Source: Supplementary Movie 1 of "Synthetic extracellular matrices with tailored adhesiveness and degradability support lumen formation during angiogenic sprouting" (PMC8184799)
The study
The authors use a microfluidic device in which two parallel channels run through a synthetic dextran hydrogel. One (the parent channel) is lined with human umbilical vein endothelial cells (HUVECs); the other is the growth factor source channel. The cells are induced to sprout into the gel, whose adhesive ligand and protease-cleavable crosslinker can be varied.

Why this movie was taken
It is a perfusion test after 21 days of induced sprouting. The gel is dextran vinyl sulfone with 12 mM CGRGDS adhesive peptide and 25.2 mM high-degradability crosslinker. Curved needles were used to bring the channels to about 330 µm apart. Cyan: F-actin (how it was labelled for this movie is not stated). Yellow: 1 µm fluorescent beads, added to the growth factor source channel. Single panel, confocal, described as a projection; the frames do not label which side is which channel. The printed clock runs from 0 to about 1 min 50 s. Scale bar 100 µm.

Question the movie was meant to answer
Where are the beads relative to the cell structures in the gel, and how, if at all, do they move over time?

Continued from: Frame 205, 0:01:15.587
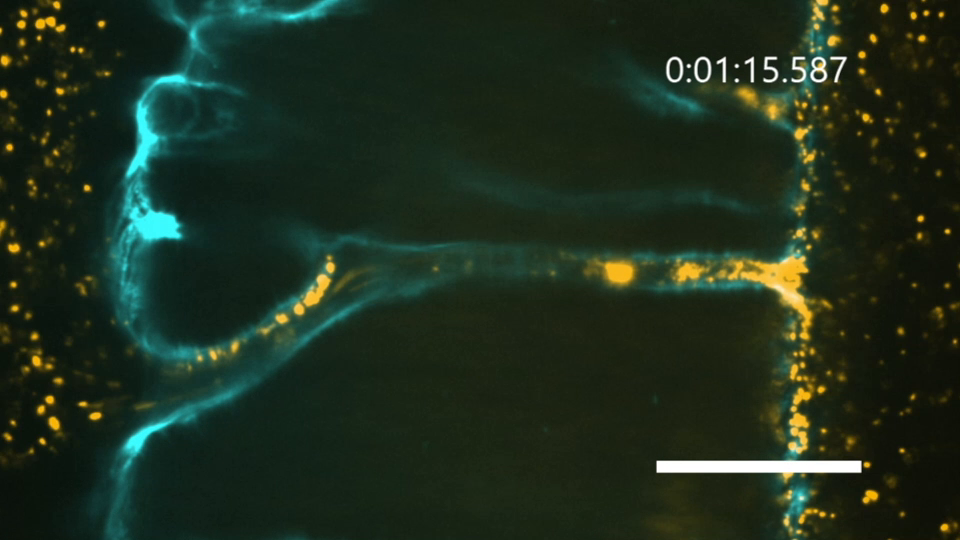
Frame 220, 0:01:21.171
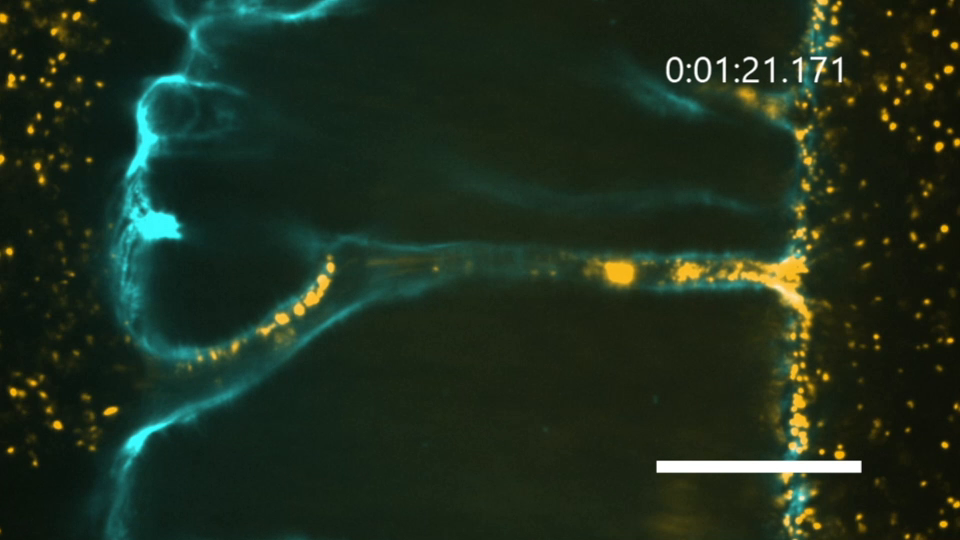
The endothelial tube is probably still feeding beads into the presumed parent channel, a few at a time rather than as an even stream. Streaks and blurred beads fill the flare's opening through 76.7 s, only faint ones remain at 77.8 s, and another streak lies there at 78.9 s. Short beads then cluster just outside the lower lip at 80 s, and a single one, stretched along the tube's axis, sits there at 81.2 s. That fits individual beads slipping through a leaky plug into nearly steady flow, although beads crossing in and out of the focal plane would also look intermittent.

At 81.2 s straight streaks lie where the tube begins to widen, just upstream of the throat, as single streaks have done at intervals before. They end close to the bead caught in mid-tube at 28 s, which has not moved, so fluid passes it while it stays stuck. Outside the lining above the flare, a small cluster climbs about 12 µm between 75.6 and 77.8 s, again matching the slow upward current.

The other lodged beads and F-actin walls are unchanged, and no bead is followed across.

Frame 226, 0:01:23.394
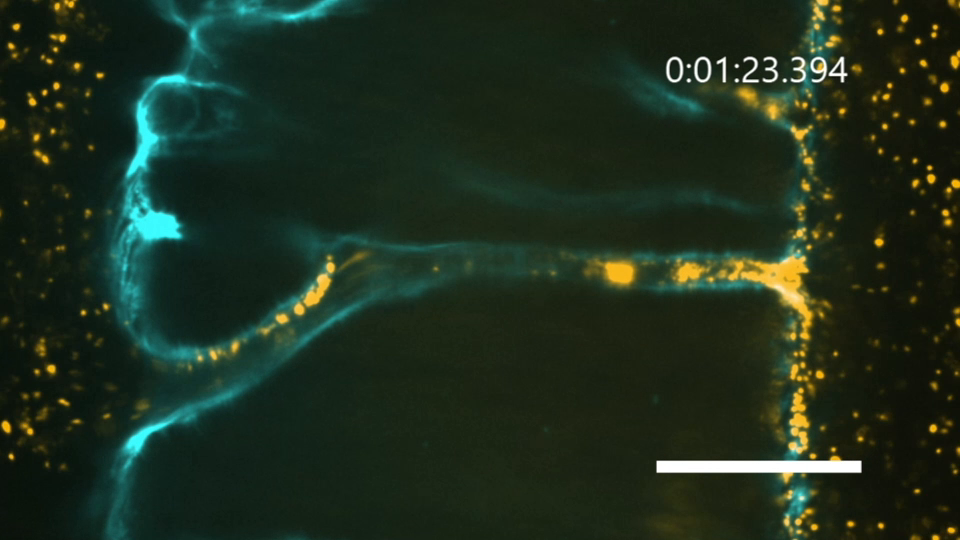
The endothelial tube is still drawing fluid from the presumed source channel, now with clearer tracks. Above the narrow mouth, a close-set pair of beads keeps its spacing over two successive scans while moving about 14 µm down the channel and slightly inward. Two larger beads farther out cover about 22 µm in the same direction. Shared, steady motion is flow, and the slower pair lies nearer the lining, where drag is greater. Some of it may be along-channel flow rather than suction.

Close to the mouth, a bead about 30 µm out is stretched toward the opening at 81.2 s, streaks reach straight out from the plug at 82.3 s, and they are gone by 83.4 s, probably beads accelerating inward. Over the same scans, streaks shift from upstream of the throat to its bend, brightest at 83.4 s; at this speed they are probably successive beads.

The lodged beads and F-actin walls are unchanged, and end-to-end passage remains inferred.

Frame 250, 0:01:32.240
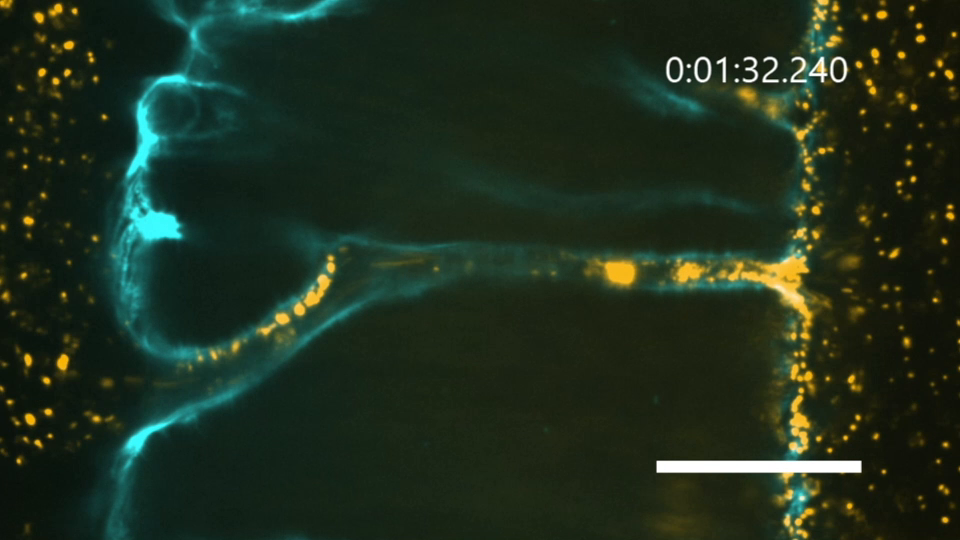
The endothelial tube still appears to be perfused, and at 92.2 s a single scan catches fast beads at three places along the path. Streaks and blurred beads fan from the narrow mouth, straight streaks lie just upstream of the throat, and a faint line of streaks leaves the flare's opening toward the presumed parent channel. These must be different beads, but one continuous open lumen explains them better than separate local currents.

Supply at the mouth remains uneven: streaks reach outward at 84.5 s, persist mainly along the lower lip at 87.8 s, and are sparse at 90 s before the fan returns. Chance bead arrivals, or beads leaving the focal plane, could account for that.

A fainter actin strand in the gel above the tube stays bead-free, perhaps because it is unlumenized, unconnected or out of focus. So beads are using the cell-lined tube, not the gel at large. The lodged beads and F-actin walls are unchanged; direction still rests on earlier tracks.

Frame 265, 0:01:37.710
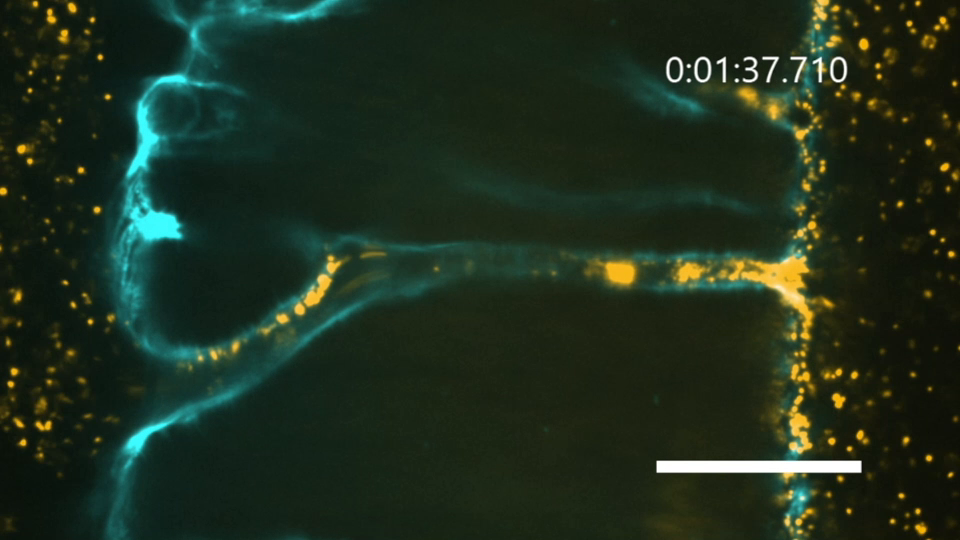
The endothelial tube is now most probably discharging into the presumed parent channel, because beads can be matched moving away from its flare. A conspicuously large bead outside the opening shifts about 18 µm outward and up the channel between 92.2 and 93.3 s, and probably continues the same way by 94.4 s. Two more beads make similar 16 µm steps over the next two scans. Matching rests on size and brightness, but repeated motion away from one opening fits an outlet and adds direction to the earlier streaks.

A streak fills the opening at 93.3 s, then shorter, fatter beads lie beyond the lower lip at 94.4 s and rounder ones by 95.5 s, as expected of a jet slowing as it spreads. Beside the lining above, one bead creeps up only about 3 µm per scan, consistent with wall drag.

Curved streaks in the throat peak around 95.5 s, so supply probably continues. The lodged beads and F-actin walls are unchanged, and no bead is followed end to end.

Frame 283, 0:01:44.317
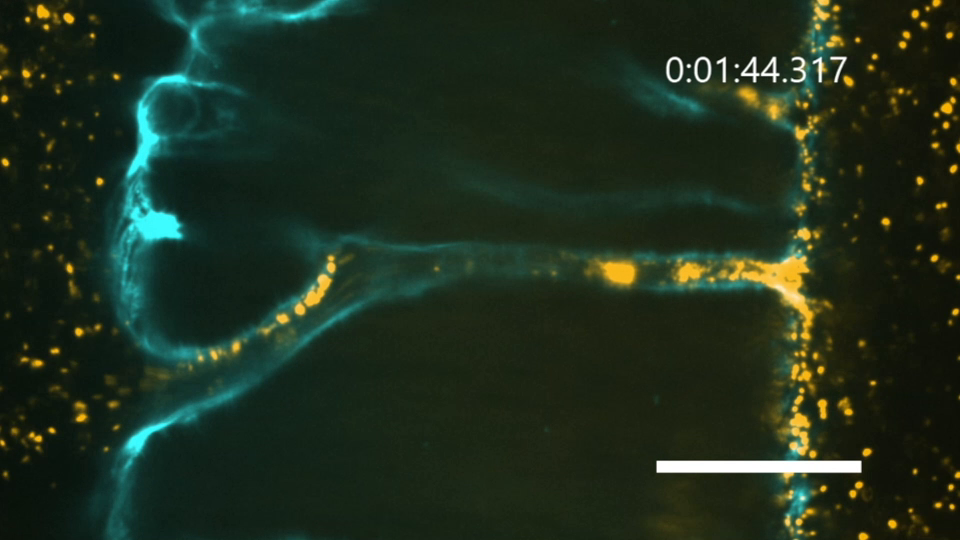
The endothelial tube is still drawing fluid from the presumed source channel, and one bead now gives the clearest single track of this inflow. From 99.9 to 103.2 s, a large round bead approaches the narrow mouth from about 77 to 28 µm away. Its path curves inward, and its steps per scan lengthen from about 13 to 24 µm; by 104.3 s it can no longer be identified. Curving and speeding up close to the opening fits suction into an open lumen, and along-channel flow alone would not turn it this way. Identity between scans is still inferred.

Streaks converge on the mouth's lower lip at 98.8 and 99.9 s and point straight out at 102.1 s. A bright streak crosses the throat at 103.2 s and blurred beads fill the flare's opening one scan later; these are probably unrelated beads in the same running flow.

Below the mouth, beads close to the source wall creep toward the lining at only 1–6 µm per scan, and such slow arrivals may add to those stuck there. Fluid seeping into the gel, or the weak outer pull of the inlet, could carry them. The F-actin walls are unchanged and no bead is followed end to end.

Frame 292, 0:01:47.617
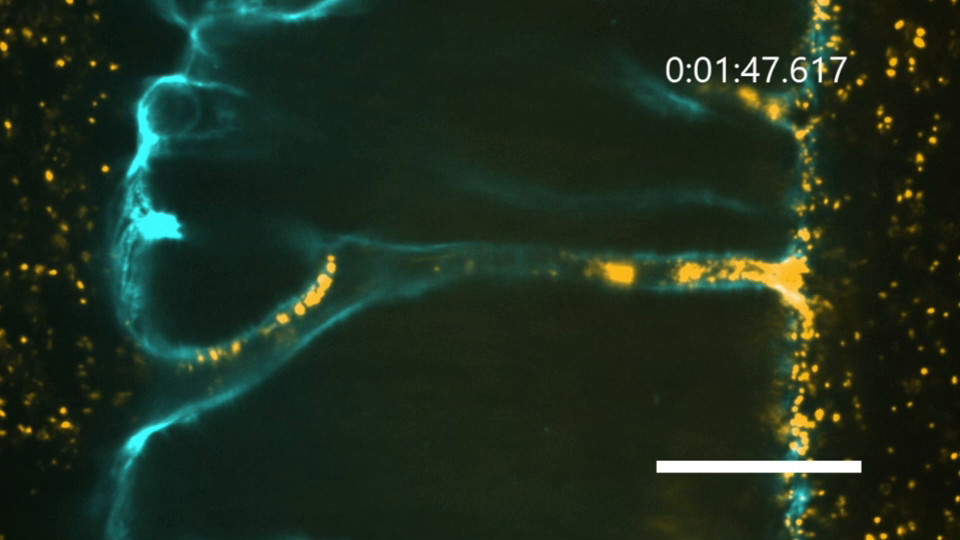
The endothelial tube is still drawing in fluid from the presumed source channel, and successive beads now appear to take the same converging path. One bead above the narrow mouth moves from about 70 to 46 µm away between 104.3 and 106.5 s, its steps lengthening from about 11 to 16 µm. It ends close to where another bead lay at 104.3 s, and that bead had probably moved about 20 µm toward the mouth one scan later. A large bead farther out covers only about 8 µm per scan. Speed that rises nearer the opening is what a steady sink into an open lumen predicts, though bead identities are inferred.

Parallel streaks point straight out from the mouth at 106.5 s and are gone at 107.6 s. The blurred beads in the flare's opening have also cleared, so outflow of beads still looks intermittent.

The trapped beads and F-actin walls are unchanged, and the gel shows no new leak. Inflow and discharge together make perfusion through the tube very likely, but no single bead has been followed across.

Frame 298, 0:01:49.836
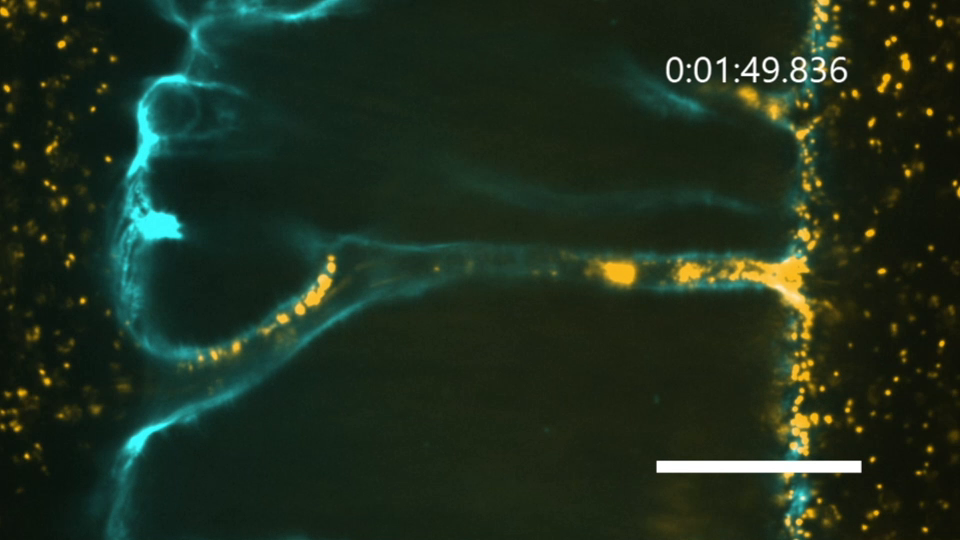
The endothelial tube is still draining the presumed source channel as the recording ends, but more slowly than before. A bead above the narrow mouth closes from about 64 to 38 µm away over two scans, its steps lengthening as its path curves inward. Average bead speeds near both the inlet and the outlet are now about 13–23% lower than at 16–47 s. Inflow and outflow that fall together are what one connected path predicts; a shrinking pressure difference between the channels, or resistance from captured beads, could be the cause. At 108.7 s short streaks stand straight out from the plug while streaks lie in the throat.

The tube has also kept catching beads slowly. The mid-tube clump covers about a quarter more area than at 16 s, the bead caught at 28 s is still in place, and the plug and row have changed little.

The F-actin walls remain fixed and the gel nearly bead-free. Over nearly two minutes, then, HUVECs have held open a partly clogged but very probably perfused lumen, with beads leaving into the presumed parent channel. This supports continuity, not barrier quality: 1 µm beads would miss leaks of small molecules. No single bead was followed across.

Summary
HUVECs have built a multicellular, F-actin-walled tube across the gel. In such cultures, cells invade along a growth factor gradient, gripping RGD and cleaving the crosslinker, then hollow out a lumen. At 0 s beads already pack the narrow mouth at the presumed source channel and line one wall of the flare into the presumed parent channel. An apparent loosening at 13 s was a focus shift.

From the first 12 s onward, free beads converge on the narrow mouth, curving in and speeding up as they near it (tracks at 18–22 and 100–110 s). Curved streaks run through the flare's throat in nearly every scan. Outside the flare, beads move away from the outlet at roughly 15–20 µm/s, slow down and turn up the parent channel (34–38, 63–67, 92–95 s). Fluid therefore very probably drains from source to parent past a leaky plug. Speed inside the tube was not measured, but the long streaks make it many times that in the channels. Speeds at both ends fall together by 13–23% between 16–47 and 78–110 s, as one connected path would predict. The actin walls hold their shape and the gel stays nearly bead-free.

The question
Beads lie in both channels, along the source wall and inside the endothelial tube, with hardly any in the surrounding gel (0, 24.5, 109.8 s). Most trapped beads stay put, and a new one sticks in mid-tube at 27.8 s. Free beads converge on the narrow mouth (0–12, 18–22, 100–110 s), streak through the throat (24.5, 83.4 s) and leave the flare (66.8, 92–95 s).

The movie answers location clearly and movement well: average bead motion at both ends shows flow into the narrow mouth and out of the flare. Which channel is the source is presumed, and no bead is followed end to end, so a connected, perfused lumen is strongly supported and not directly traced. It says nothing about small-molecule barrier function.

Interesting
1. Beads lodge at the narrow mouth, in mid-tube and along one flare wall, and capture continues slowly. The mid-tube clump grows by about a quarter between 16 and 110 s, while the plug and row change little. Beads may stick where the lumen narrows or bends, and this may help slow the flow. Capture is fairly sure, its cause is not; compare coated beads and stain for uptake or surface glycocalyx.

2. The tube is narrow at the source, with actin walls about 14 µm apart, and flared at the parent. In collagen gels, all HUVEC sprouts at least 11 µm wide admitted 1 µm beads (PMC8044977), so an open lumen here is expected. The flare may reflect widening from the sprout's base, or cells merging there. The shape is clear, the cause a guess; image lumen formation over days and count nuclei along the tube.

3. Beads sit almost still in an actin-bordered opening on the source wall, and a faint strand nearby is bead-free. Beads close to the source wall below the mouth also creep toward the lining. HUVECs may have spread along this wall and re-entered the gel, or these may be other sprouts with blocked or immature lumens; the creep may be fluid seeping into the gel. Unsure; use three-dimensional imaging with junction and polarity markers, plus fluorescent dextran.

